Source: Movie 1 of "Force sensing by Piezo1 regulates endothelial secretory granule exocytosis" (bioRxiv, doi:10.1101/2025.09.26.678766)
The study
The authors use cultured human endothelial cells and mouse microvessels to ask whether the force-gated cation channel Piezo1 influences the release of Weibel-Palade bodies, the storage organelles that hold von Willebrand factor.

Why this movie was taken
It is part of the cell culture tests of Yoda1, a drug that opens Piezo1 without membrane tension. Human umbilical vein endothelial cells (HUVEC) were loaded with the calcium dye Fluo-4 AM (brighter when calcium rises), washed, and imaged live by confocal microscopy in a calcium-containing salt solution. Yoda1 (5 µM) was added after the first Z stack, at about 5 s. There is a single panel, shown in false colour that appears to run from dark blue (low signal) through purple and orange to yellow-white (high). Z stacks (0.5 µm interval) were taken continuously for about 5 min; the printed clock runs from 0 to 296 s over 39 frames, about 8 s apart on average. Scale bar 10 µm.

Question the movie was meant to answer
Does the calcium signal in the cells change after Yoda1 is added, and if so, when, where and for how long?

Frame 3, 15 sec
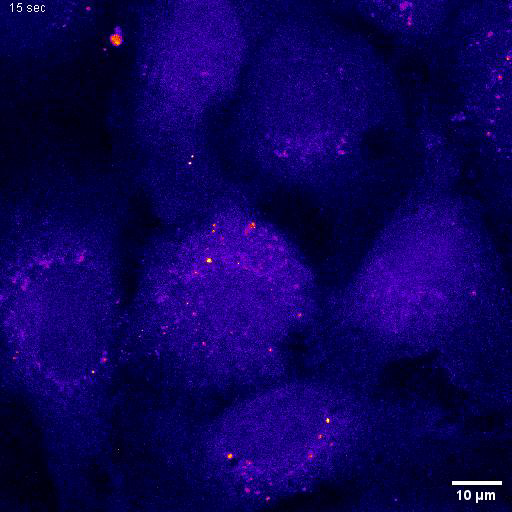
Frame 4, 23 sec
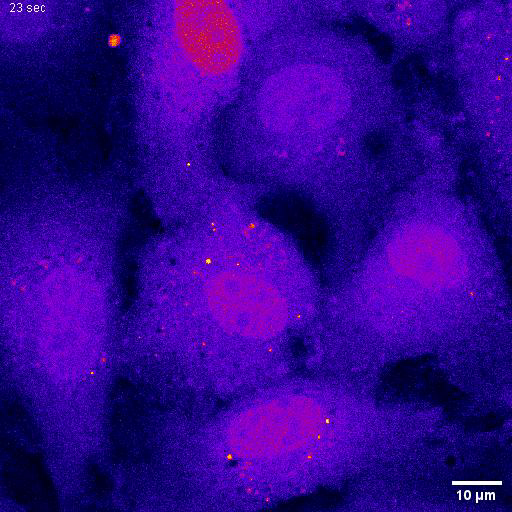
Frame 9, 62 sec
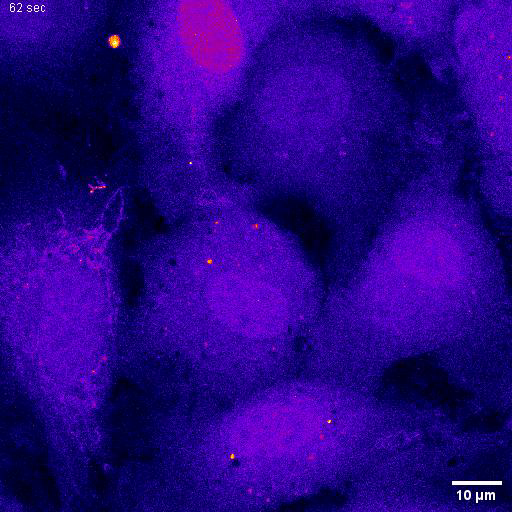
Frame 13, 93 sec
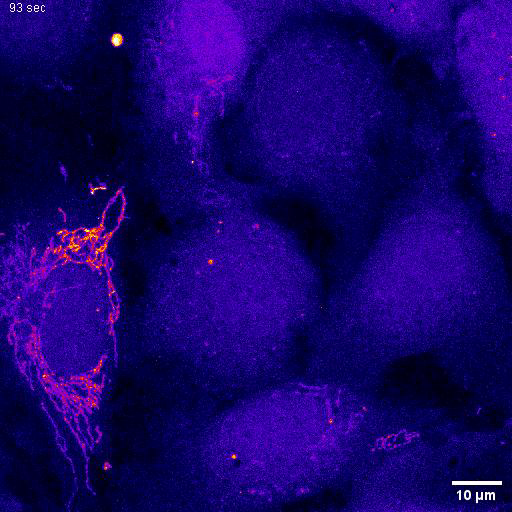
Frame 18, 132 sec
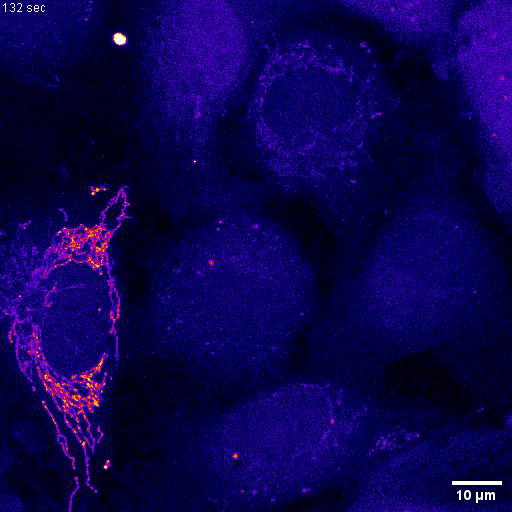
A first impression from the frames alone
Probable mitochondria gain Fluo-4 signal while the cytosol and nucleus of the same cell dim. Seen: threads appear from about 46 s, after the shared cytosolic peak near 31 s. They brighten strongly to 109 s above the nucleus and to about 124-132 s below it, while the adjacent nucleus darkens. Because the threads gain signal themselves, a fading background cannot account for them. Known: the mitochondrial uniporter takes up calcium during a cytosolic rise, and AM dyes can load the matrix. Inferred: Yoda1-evoked calcium may be passed into a matrix pool that outlasts the cytosolic transient, with possible effects on metabolism or on shaping the secretion signal. That only this cell shows it so strongly suggests a difference in uptake, dye compartmentation, light stress or imaged plane. The background mentions no mitochondrial response.

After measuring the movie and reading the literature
Mitochondria-like threads brighten after shared calcium pulse
After a Piezo1-opening drug was added, all the measured human endothelial cells in one movie showed an early rise in calcium-dye signal, and in 5 of 8 of them thread-like networks that look like mitochondria then brightened 55 to 148 seconds into the movie, although it is not shown that the drug or calcium itself caused this.

What cannot be tested comes first. There is no vehicle control, Piezo1 or uniporter knockdown, mitochondrial marker or second calcium movie, so neither the cause nor the identity of these structures is shown.

Mitochondria usually take up calcium soon after the cytosol fills with it. In this movie HUVEC given Yoda1 share a Fluo-4 rise peaking at about 31-39 s. The first reader saw threads in the left cell brighten afterwards while its nucleus dims, and that is right. Threads above the nucleus climb from 36 at the cytosolic peak to 110 at 109 s, while cytosol a few pixels away falls from 36 to 23 and the nucleus from 58 to 25. Shifted masks stay low. The branching, perinuclear and tail-directed shape suggests mitochondria. Upper threads lead lower ones (34 tiles, Spearman 0.77).

The cell is not alone. With threads chosen on half the frames and measured on the rest, 5 of 8 cells exceed twice an early-frame null and show visible threads, with onsets at 55, 70, 78, 101 and 148 s. Only two, left and upper-left, are strong. Centre and right cells are at the null, the right-edge cell is unclear, and a ninth patch is visible but unmeasurable. So onset varies among five cells. Whether strength follows the cytosolic peak cannot be decided with eight cells.

Two results count against the reader's interpretation. Nuclear signal ends at 0.24-0.44 of its starting value in 6 of 7 cells, so bleaching or dye loss is mixed into the dimming. And cytosolic calcium after 5 µM Yoda1 in HUVEC has been reported to stay raised for 8 min (PMC7948745). The matrix may be filling during a sustained cytosolic signal; that it outlasts the cytosol is unproven.

The best explanation, inferred, is Fluo-4 trapped in the matrix reporting a calcium rise there. No thread excess is seen at the cytosolic peak in the five cells, which argues against fast uptake alone, though bright cytosol could hide a small early rise. Light stress is the main rival: scanning was continuous, and one network vanished within 8 s, although a local focus change could do that. Dye redistribution is next.

The paper plots one smooth average (Fig. 1C) and speaks of cytosolic calcium; the passages and supplement read do not mention mitochondria. The nearest opened paper, PMC9729216, already shows Piezo1-linked mitochondrial calcium in HUVEC, with a rise within 1 s of flow. What is left as new is small: a late, variably timed, thread-like brightening after Yoda1 in 5 of 8 cells of a single movie.

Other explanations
(1) Light- or overload-driven mitochondrial stress as main cause: about 20%. For: continuous scanning, heavy dye loss, spread onsets, upper-middle second network lost within one 8 s interval (29 to 15, surround 14 to 11). Against: no thread gain before drug, but only 1-3 pre-drug stacks, so weak. (2) Dye movement, late hydrolysis or pH change in the matrix: about 15%. For: strength differs greatly between cells. Against: signal returns to the local level. (3) ER instead of mitochondria: about 5%. (4) Focus or haze unmasking static threads: under 5% in the left cell (raw gain, small drift); not excluded for the weak cells or the upper-middle cell's abrupt loss. (5) Display scaling under 2%; flavin or Yoda1 fluorescence under 3%, judged from size and reversibility, not tested. Probabilities are judgements and overlap.

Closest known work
Nearest opened: PMC9729216 (passages). HUVEC with mito-GCaMP6 under shear: matrix calcium rises within 1 s in all cells and slowly declines; about 20% of unmodified cells show 1-2 later transients; in uniporter-overexpressing cells transients of about 5 s depend on Piezo1. Same: HUVEC, Piezo1-linked mitochondrial calcium, cell-to-cell variation. Differs: flow, targeted sensor, immediate rise, brief events. PMC7948745 (passages): Yoda1 2 and 5 uM in HUVEC raises cytosolic calcium with a sustained phase to 8 min, TRPV4-dependent for Piezo1-induced entry; cytosolic dye only; it offers an ordinary source for late matrix filling. PMC6828775 (passages): Yoda1 plus TRAIL depolarises PC3 mitochondria; no matrix calcium imaging. Abstract openings only: PMC9233385, PMC11335255 (Piezo1 agonist and mitochondrial potential, ROS or fragmentation in other cells). Left as new: only the late thread-like Fluo-4 brightening after Yoda1, in 5 of 8 HUVEC of one movie; not found in ten searches of open literature.

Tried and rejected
'Only this cell': rejected for presence (5 of 8), kept for strength. My earlier statement that thread size does not follow the cytosolic peak: withdrawn; Spearman is -0.43 (P 0.29) with nuclear peak and +0.36 (P 0.39) with fold rise, n = 8, which cannot decide either way. Fragmentation: along-thread variation is flat in the upper-left cell (0.44-0.52) and rises in the left cell only as signal fades; not claimed. Cytosolic release when the upper-middle network vanished: surround fell, so no evidence. Persistent puncta as a focus gauge: too noisy. Drift or haze as source in the left cell: displacement 0.3 px or less in sampled pairs after frame 4, and raw gain.

